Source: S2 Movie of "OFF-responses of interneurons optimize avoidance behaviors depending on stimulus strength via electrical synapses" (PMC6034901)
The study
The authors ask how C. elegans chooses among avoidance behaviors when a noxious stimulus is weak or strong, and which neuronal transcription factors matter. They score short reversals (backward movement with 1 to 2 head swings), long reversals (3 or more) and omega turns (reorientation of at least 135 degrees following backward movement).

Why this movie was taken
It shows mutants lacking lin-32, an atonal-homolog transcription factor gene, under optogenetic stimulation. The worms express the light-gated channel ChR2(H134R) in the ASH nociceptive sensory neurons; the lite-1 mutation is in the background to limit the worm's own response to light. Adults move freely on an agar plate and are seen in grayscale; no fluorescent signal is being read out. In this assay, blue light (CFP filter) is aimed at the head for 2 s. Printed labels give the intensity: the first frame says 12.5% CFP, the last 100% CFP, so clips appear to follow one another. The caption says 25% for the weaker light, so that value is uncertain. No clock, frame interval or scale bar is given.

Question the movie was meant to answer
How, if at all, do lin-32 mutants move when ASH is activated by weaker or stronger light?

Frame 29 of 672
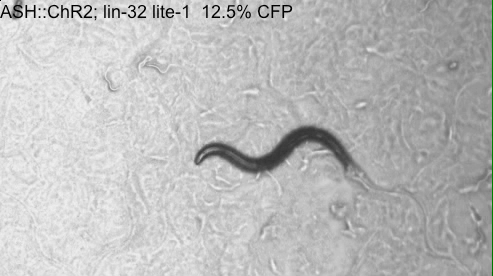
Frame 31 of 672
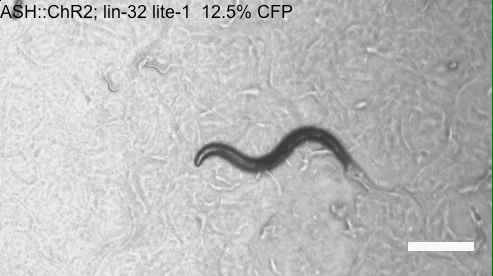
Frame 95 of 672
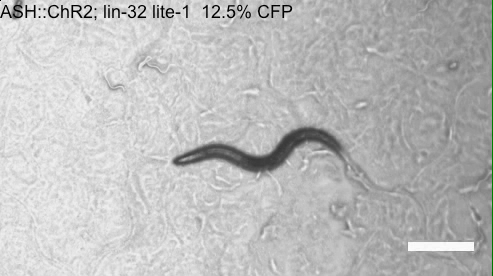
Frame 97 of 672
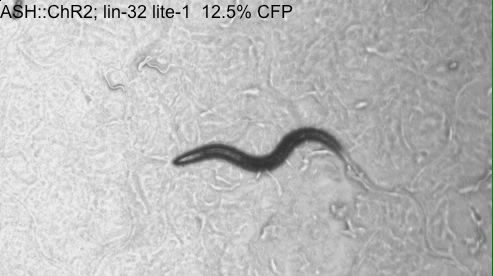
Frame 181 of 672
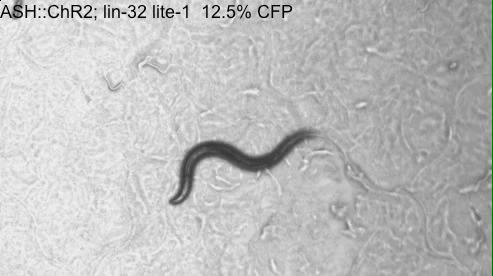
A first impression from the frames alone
Light onset appears to cancel a head bend in progress and hold the head fairly straight, although no backing follows. Seen: at 12.5% the head curl deepens through frames 1, 20, 29 and 31, is already opening by 39, and is undone by 58; the head stays extended with only small tip tilts to the end of the pulse. At 25% the tip bend deepens through 192, 211 and 215, is straight by 230, and stays nearly straight through 281 except for a slight dip at 269. At 100% the head had begun uncurling before the light, so its onset is uninformative, but it stays nearly fixed from 427 to 479. The earlier notes treated these as free exploratory swings and did not align them to the pulse. Established: in normal escape from anterior touch, head oscillations are suppressed during backing, through tyramine from RIM acting on head motor neurons and neck muscle. Inference: ASH activation in lin-32 mutants may still reach a head-control branch while failing to recruit the backing branch, so escape components would separate. With two informative onsets, a chance match to the head-swing cycle is possible.

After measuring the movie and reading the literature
Light may briefly straighten a mutant worm's head
In two of three lin-32 mutant worms filmed, neither of which backed up, a bent nose began to straighten close to the moment that light activated the pain-sensing ASH neurons, but the head was no quieter than before the light and two trials cannot rule out ordinary head swings.

The decisive tests cannot be run here: no pulses without retinal, no pulses randomised to head phase, and one worm per intensity. What follows concerns two informative worms.

A worm startled from the front normally backs up and stops sweeping its nose. The first reader proposed that lin-32 mutants, which failed to back up, still cancel a head bend and hold the head straight when ASH is lit. I traced the midline and aligned it to the printed light bar.

The turn near onset is there in two of three clips. At 12.5% the nose, bent 46 degrees, opens to 19 within eight frames and to zero by about frame 55, though the bend had levelled off and peaked one kept frame before the light bar. At 25% it bends to 31 degrees two frames after onset and is back to 12 by frame 221. At 100% the head was already uncurling, and a late backward step occurs inside the pulse.

The hold is seen in one of two. At 12.5% the nose swings from +21 to -13 degrees in the light and moves more than before it (1.35 against 0.57 degrees per frame), while the worm crawls on. At 25% the head stays within about 13 degrees after frame 221, but it was nearly as quiet beforehand (0.71 before, 0.65 during); the contrast comes from swings to 51 and 60 degrees after the light.

Is it evoked? About three in ten arbitrary onsets would look as good, so two matches are roughly a one-in-ten event. At 12.5% the more posterior neck bend persists while the tip opens, as in plain crawling. One non-reversing lin-32 worm in the drop test shows no hold. Controls reverse and cannot serve as the comparison.

In favour, forward travel at 25% falls from 0.23 to 0.05 px per frame in the pulse and stays low afterwards, yet large head swings return only after the light. That is one animal.

The paper scores reversals and omega turns only. It already plots lin-32 non-reversal and shows RIM marker expression intact. Fig 6A shows one lin-32 no-reversal head nearly still with calcium on both neck sides, closer to stiffening than relaxation. Head suppression through tyramine and LGC-55, including on direct RIM stimulation, is known.

Judgement: ordinary swing phase about 65%; a weak ASH-evoked response about 20%; a response to the light itself about 10%; handling or measurement about 5%. Mechanism is untested.

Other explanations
(1) ASH-driven partial escape, too weak to cause backing: about 20%. For: 25% clip, forward travel drops in the pulse, and large swings return only after light-off while the body is still stalled, 1 of 2 clips; RIM marker expression is reported normal in lin-32; tyramine/LGC-55 suppresses head movement and forward drive. Against: head already quiet before the 25% pulse; no hold at 12.5%; no perturbation. Head and forward arrest together are a known tyramine action, so a separate head branch is not required.
(2) Direct light response, independent of ChR2: about 10%. For: without retinal about 20-25% of lin-32 animals still reverse (Fig 1E), and lite-1 worms without ChR2 reverse in about 13-35% (S1B Appendix; checks, read by eye). Against: 12.5% light is weak. No no-retinal movie exists to test it.
(3) Handling or measurement: about 5%. Segmentation is excluded by raw crops; background debris stays put, against stage movement.
(4) A form of (1): stopping with both-sided neck contraction, not relaxation. Fig 6A shows one lin-32 'No reversal' drop-test head nearly still over 1.5 s with calcium on both sides.

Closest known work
Nearest opened: PMC4562599 (passages): 2 s blue light on RIM::ChR2 relaxes the neck and suppresses head oscillations through tyramine and LGC-55, in an unc-3 background. Same: light-evoked head quieting. Differs: RIM not ASH, no lin-32. Left as new, if real: the response to ASH light in lin-32 animals that do not back up, seen at most in 2 worms.
PMC3614513 (passages opened): anterior touch couples backing with suppressed head movement through tyramine; exogenous tyramine affects body and head movement through different receptors. Differs: touch or drug.
PMC10770330 (not opened; abstract opening): ASH cooling avoidance through AIZ, RIA, AVA and AIB-RIM.
PMC10050701 (not opened; abstract opening): ASH-RIM-ADL feedback.
PMC4653917 (not opened; abstract opening): reversal versus curve in acid avoidance. Eight searches were not returned in full; seven searches made gave no report of ASH-evoked head quieting without backing in lin-32.

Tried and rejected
Fixed threshold truncated the midline in the 100% clip; replaced by a higher one. Light-induced segmentation artefact: rejected from raw crops. 'Head held straight' at 12.5%: rejected, it swings about 34 deg. Head quieter in light than before: not supported in either clip. 'No backing follows' as a rule: rejected for 100%. Forward stall as sole cause of the quiet head at 25%: not supported, since swings return while still stalled. The velocity tracker detects the visible control reversals at all three intensities; it is smoothed over 12 frames, so latencies were not read from it.

